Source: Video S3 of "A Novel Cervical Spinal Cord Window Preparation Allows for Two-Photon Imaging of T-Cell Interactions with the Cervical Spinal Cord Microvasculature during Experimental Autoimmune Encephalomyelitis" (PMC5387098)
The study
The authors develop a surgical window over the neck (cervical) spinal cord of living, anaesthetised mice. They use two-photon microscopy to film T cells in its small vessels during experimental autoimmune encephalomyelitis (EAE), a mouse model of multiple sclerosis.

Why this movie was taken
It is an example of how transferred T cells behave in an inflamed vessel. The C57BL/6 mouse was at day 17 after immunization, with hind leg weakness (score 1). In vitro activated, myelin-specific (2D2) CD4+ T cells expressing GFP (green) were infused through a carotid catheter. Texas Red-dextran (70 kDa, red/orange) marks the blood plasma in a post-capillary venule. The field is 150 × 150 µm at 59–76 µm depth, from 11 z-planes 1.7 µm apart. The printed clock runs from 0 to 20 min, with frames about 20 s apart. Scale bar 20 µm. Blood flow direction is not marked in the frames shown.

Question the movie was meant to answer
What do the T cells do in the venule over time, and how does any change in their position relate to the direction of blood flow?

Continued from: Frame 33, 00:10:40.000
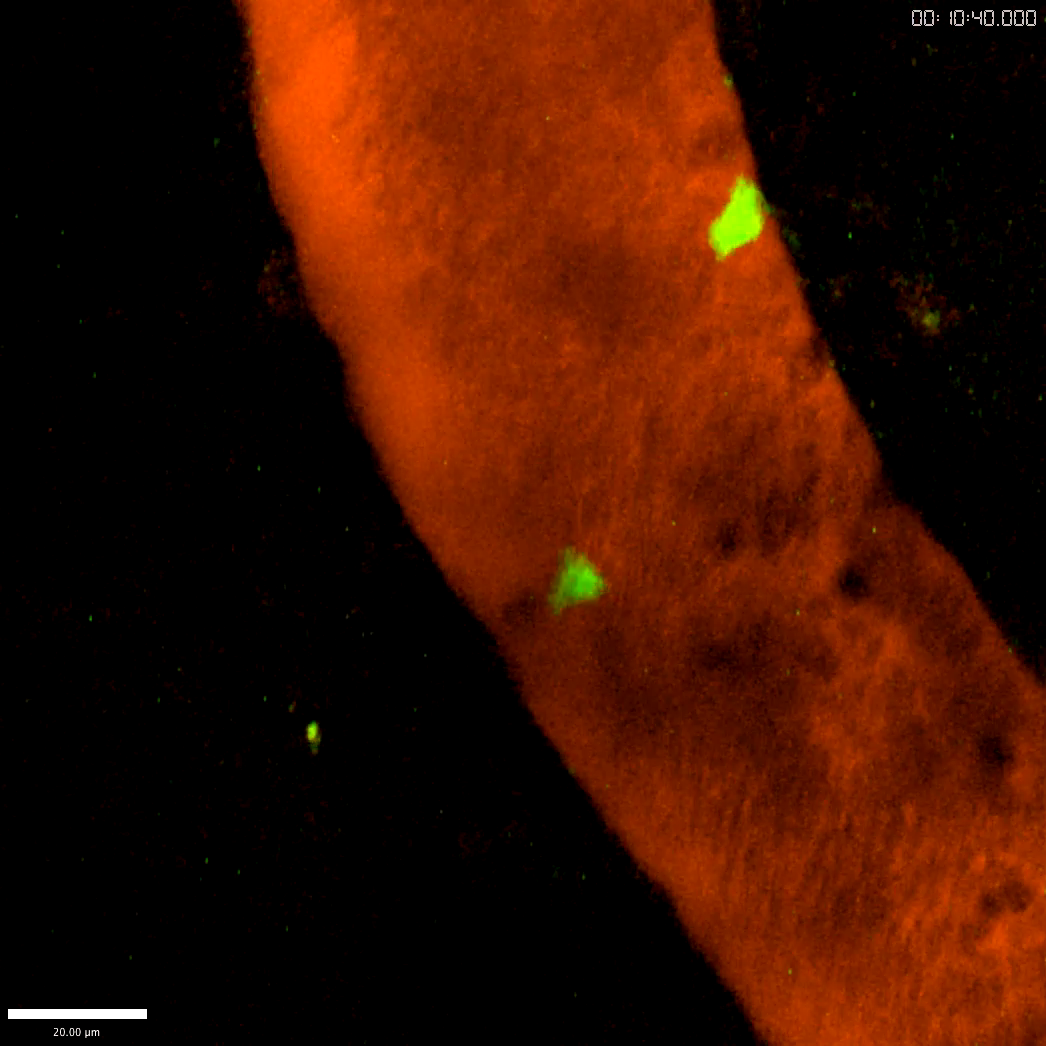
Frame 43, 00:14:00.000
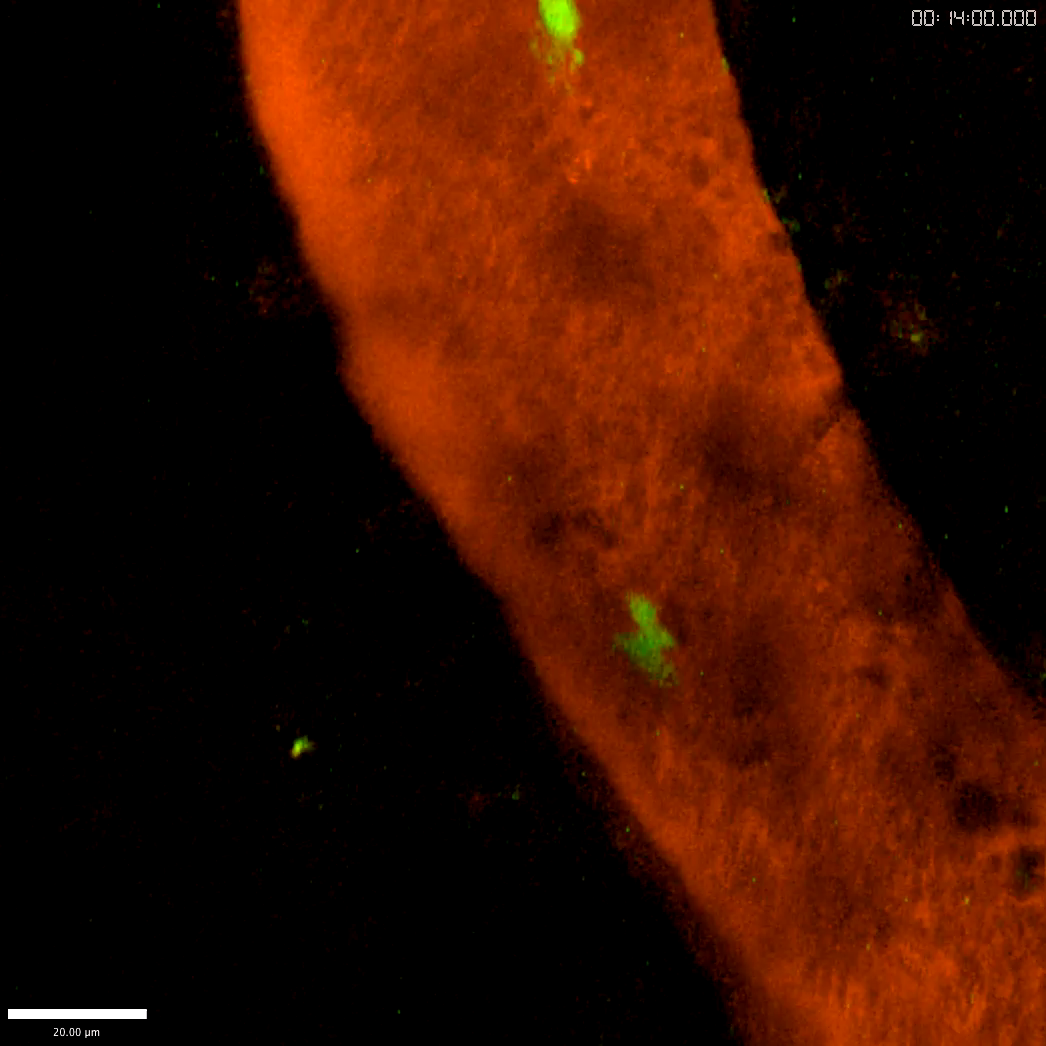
The two T cells now travel in opposite lengthwise directions. If flow runs one way through this segment, at least one of them is crawling against it, though which one remains unknown. Assuming identities held and allowing for tissue shift, the former margin cell kept going along the wall for another 17 µm until 12:00, then turned off it, crossed some 16 µm inward by 13:00 and ran lengthwise again. Its net displacement is at least 38 µm (over 11 µm/min). It is leaving the field, trailing GFP+ fragments that are probably uropod or retraction fibres.

The other cell moved about 15 µm by 13:40, mainly lengthwise, the same way it had advanced by 07:20, so it resumed its earlier heading after the crosswise detour. It kept changing shape and ends further from the wall, toward the vessel midline. Such a turn and return favours self-generated polarity and integrin traction over passive drift. It stays dim away from the wall, so my curved-wall explanation is weakened; it may lie at the depth limit or be thinly spread.

Dye-free gaps persist for minutes in places and vanish in others, consistent with host leukocyte turnover. Neither T cell visibly crosses.

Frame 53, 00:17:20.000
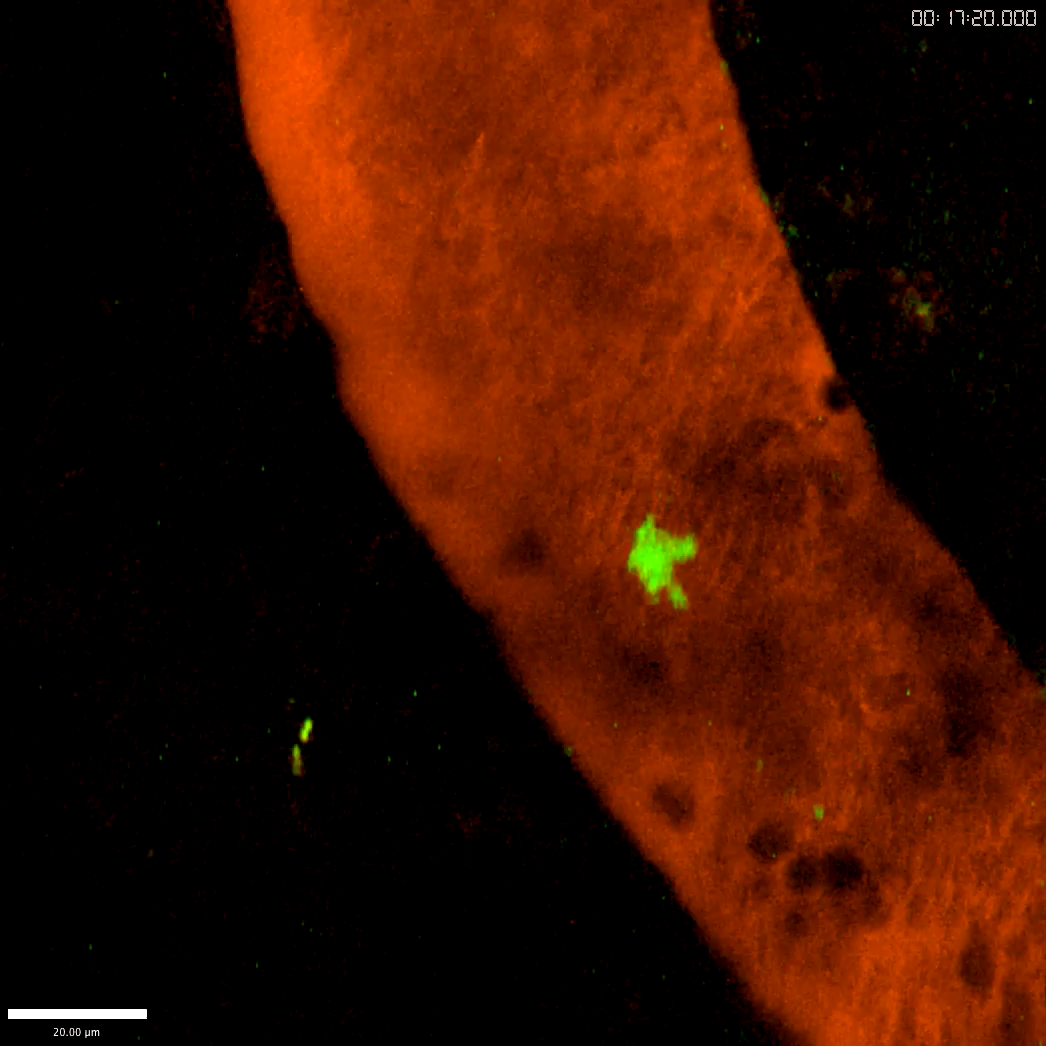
The remaining T cell has reversed lengthwise and then paused, alternating between crawling and probing. After allowing for tissue shift it is about 9–12 µm from its place at 14:00, obliquely: lengthwise against its own two earlier advances, the way its partner was heading, and partly toward the midline. It made that move before 16:20, while the partner was last seen leaving the field at about 15:00. Since then its net displacement has stayed within tissue motion, while its outline changed from compact to several protrusions, probably actin-driven sampling of endothelial adhesion or chemokine cues. Having gone both ways along the axis, this one cell has probably crawled both with and against flow, assuming flow held one direction. Which leg was upstream remains unknown.

Its strong GFP signal has returned, so the earlier dimness was probably depth or spreading rather than exit or death. It still overlaps the lumen, with no visible crossing.

A group of rounded, dye-free gaps appeared further along the venule by 15:00, at first strung across it. Some persist while others rearrange and spread apart, consistent with continued recruitment and crawling of unlabelled host leukocytes on the inflamed wall.

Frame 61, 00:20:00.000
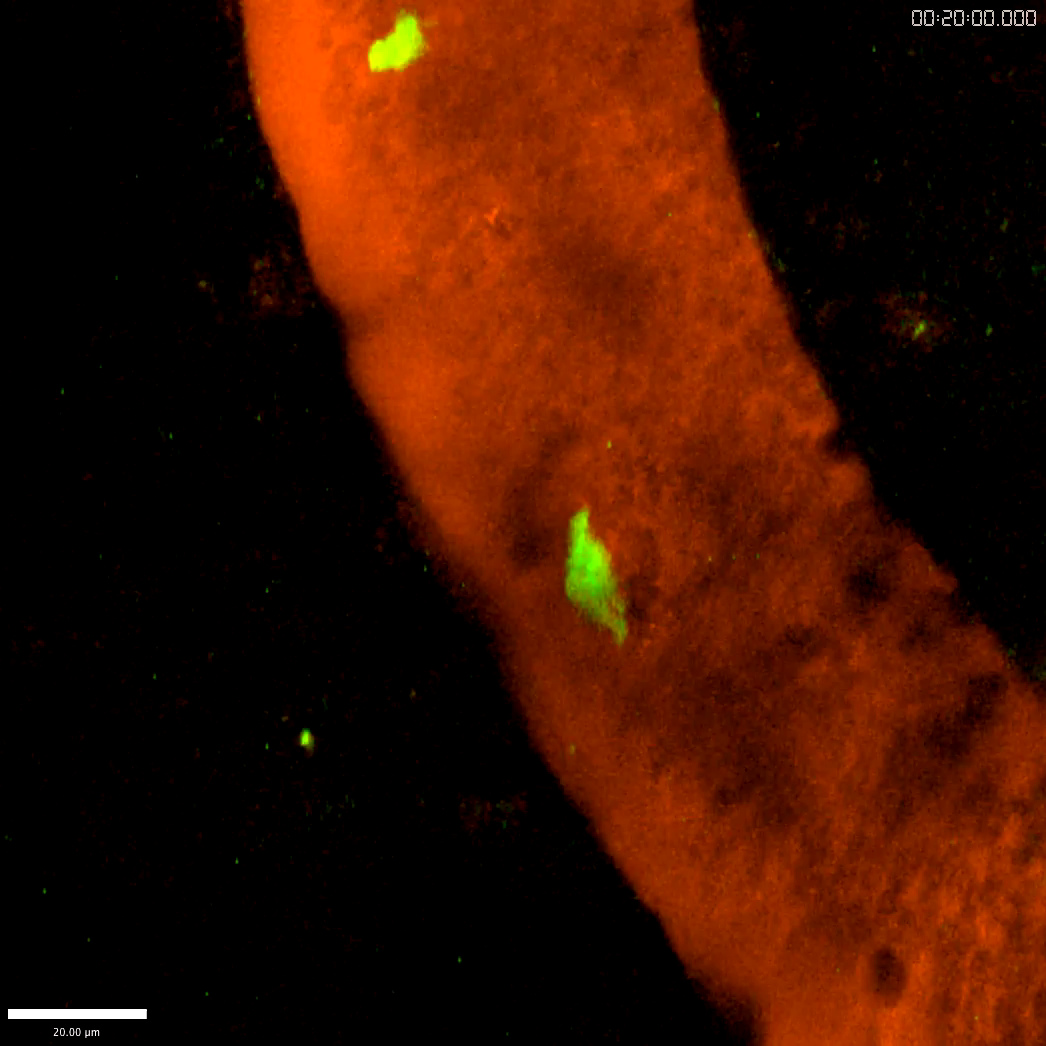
The T cells are still patrolling the inflamed endothelium at the end, with no visible crossing. After allowing for tissue shift, the remaining cell moved about 8–10 µm, more across the venule than along it, with most of its sideways shift done by 19:00. It then swung its long axis from crosswise to lengthwise, stretching to about 20 µm while barely advancing. Probably new actin-driven fronts compete until one wins stable integrin contacts.

By 19:00 a second GFP+ T cell appears at the end of the venule through which the partner left about four minutes earlier. It edges in and out before its compact body comes into view, so it is attached or crawling rather than free-flowing. It may be a newcomer or the departed cell returning.

The cluster of dye-free gaps has thinned, but not all its members let go. One gap seems to creep from the cluster to the vessel edge, where it becomes a notch in the dye by 19:20, and another creeps some 15 µm lengthwise by 20:00. Those paths fit crawling host leukocytes, the notch being one lying against the wall in profile. Gaps beside the T cell and along the other margin persist. The lengthwise reversals still imply some crawling against a steady flow, but the frames cannot show which legs were upstream.

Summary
In EAE, T cells leave the blood mainly through inflamed post-capillary venules. In other work, they arrest and crawl there using integrins that bind endothelial ICAM-1 and VCAM-1, and ICAM-1 rather than VCAM-1 supports crawling against flow [PMC10204262]. This movie shows the arrested and crawling stages. At 00:00 two GFP+ 2D2 cells already cling to the venule. By 00:40 the margin cell begins moving, while the other mostly probes in place. The margin cell then crosses the venule in a zigzag. The two come within about 4 µm around 03:00, overlap at 05:00–05:20 and touch again around 06:40, and by 07:20 both travel. At about 08:00 the former margin cell, now at the opposite wall, reverses lengthwise; by 14:00 it is leaving the field at over 11 µm/min while the other moves the opposite way. The remaining cell then reverses too, pauses and repeatedly changes shape. By 19:00 a second GFP+ cell is present, a newcomer or a returning cell. Unlabelled, dye-free gaps, probably host leukocytes, come and go. Texas Red-dextran shows no obvious leak, and no T cell visibly crosses the wall.

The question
The movie answers partly. The T cells clearly remain in the venule, change shape and crawl lengthwise, obliquely and across it (00:00, 04:40, 07:20, 10:40), at roughly 7–12 µm/min net when travelling, faster than the 4 µm/min or so reported on cultured brain endothelium [PMC3560242]. The kymograph shows the venule margin shifting abruptly between frames, but the long, divergent tracks exceed that tissue motion. The former margin cell's reversal at about 08:00, the opposite lengthwise movement by 14:00, and the remaining cell's reversal between 13:40 and 16:20 imply that some crawling was against flow if flow kept one direction. The movements after 07:20 hold even if the cells' identities were confused in the earlier overlaps, because the cells stayed well apart afterwards. Flow direction is not marked or resolved, so no leg can be called upstream. Crossing hidden by projection cannot be excluded.

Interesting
Each T cell switches between probing and travelling, and the initially probing cell starts travelling between 05:20 and 06:00, just after the first overlap. Local adhesion or chemokine cues, or the encounter itself, could trigger this. I am confident of the switching but not of its cause. Tracking many cells with ICAM-1 or chemokine-receptor blockade would test it.

A brighter, smoother dextran layer lines one wall and fades toward the segment rich in dye-free gaps. It could be a cell-poor stream from a tributary mixing downstream, so the departing cell may have crawled upstream, which is the direction CD4+ T cells prefer on brain and spinal cord endothelium in other work [PMC3560242]. Confidence is low, because vessel depth could look similar. Fast line scans of red cells would show flow direction and speed.

Dye-free gaps cluster from about 15:00 and thin out after 17:20. One seems to creep to the vessel edge and become a notch in the dye by 19:20, so at least some notches are probably host leukocytes against the wall in profile. I am moderately sure of leukocytes but cannot name their type. Ly6G, CD11b and endothelial labels would identify them.

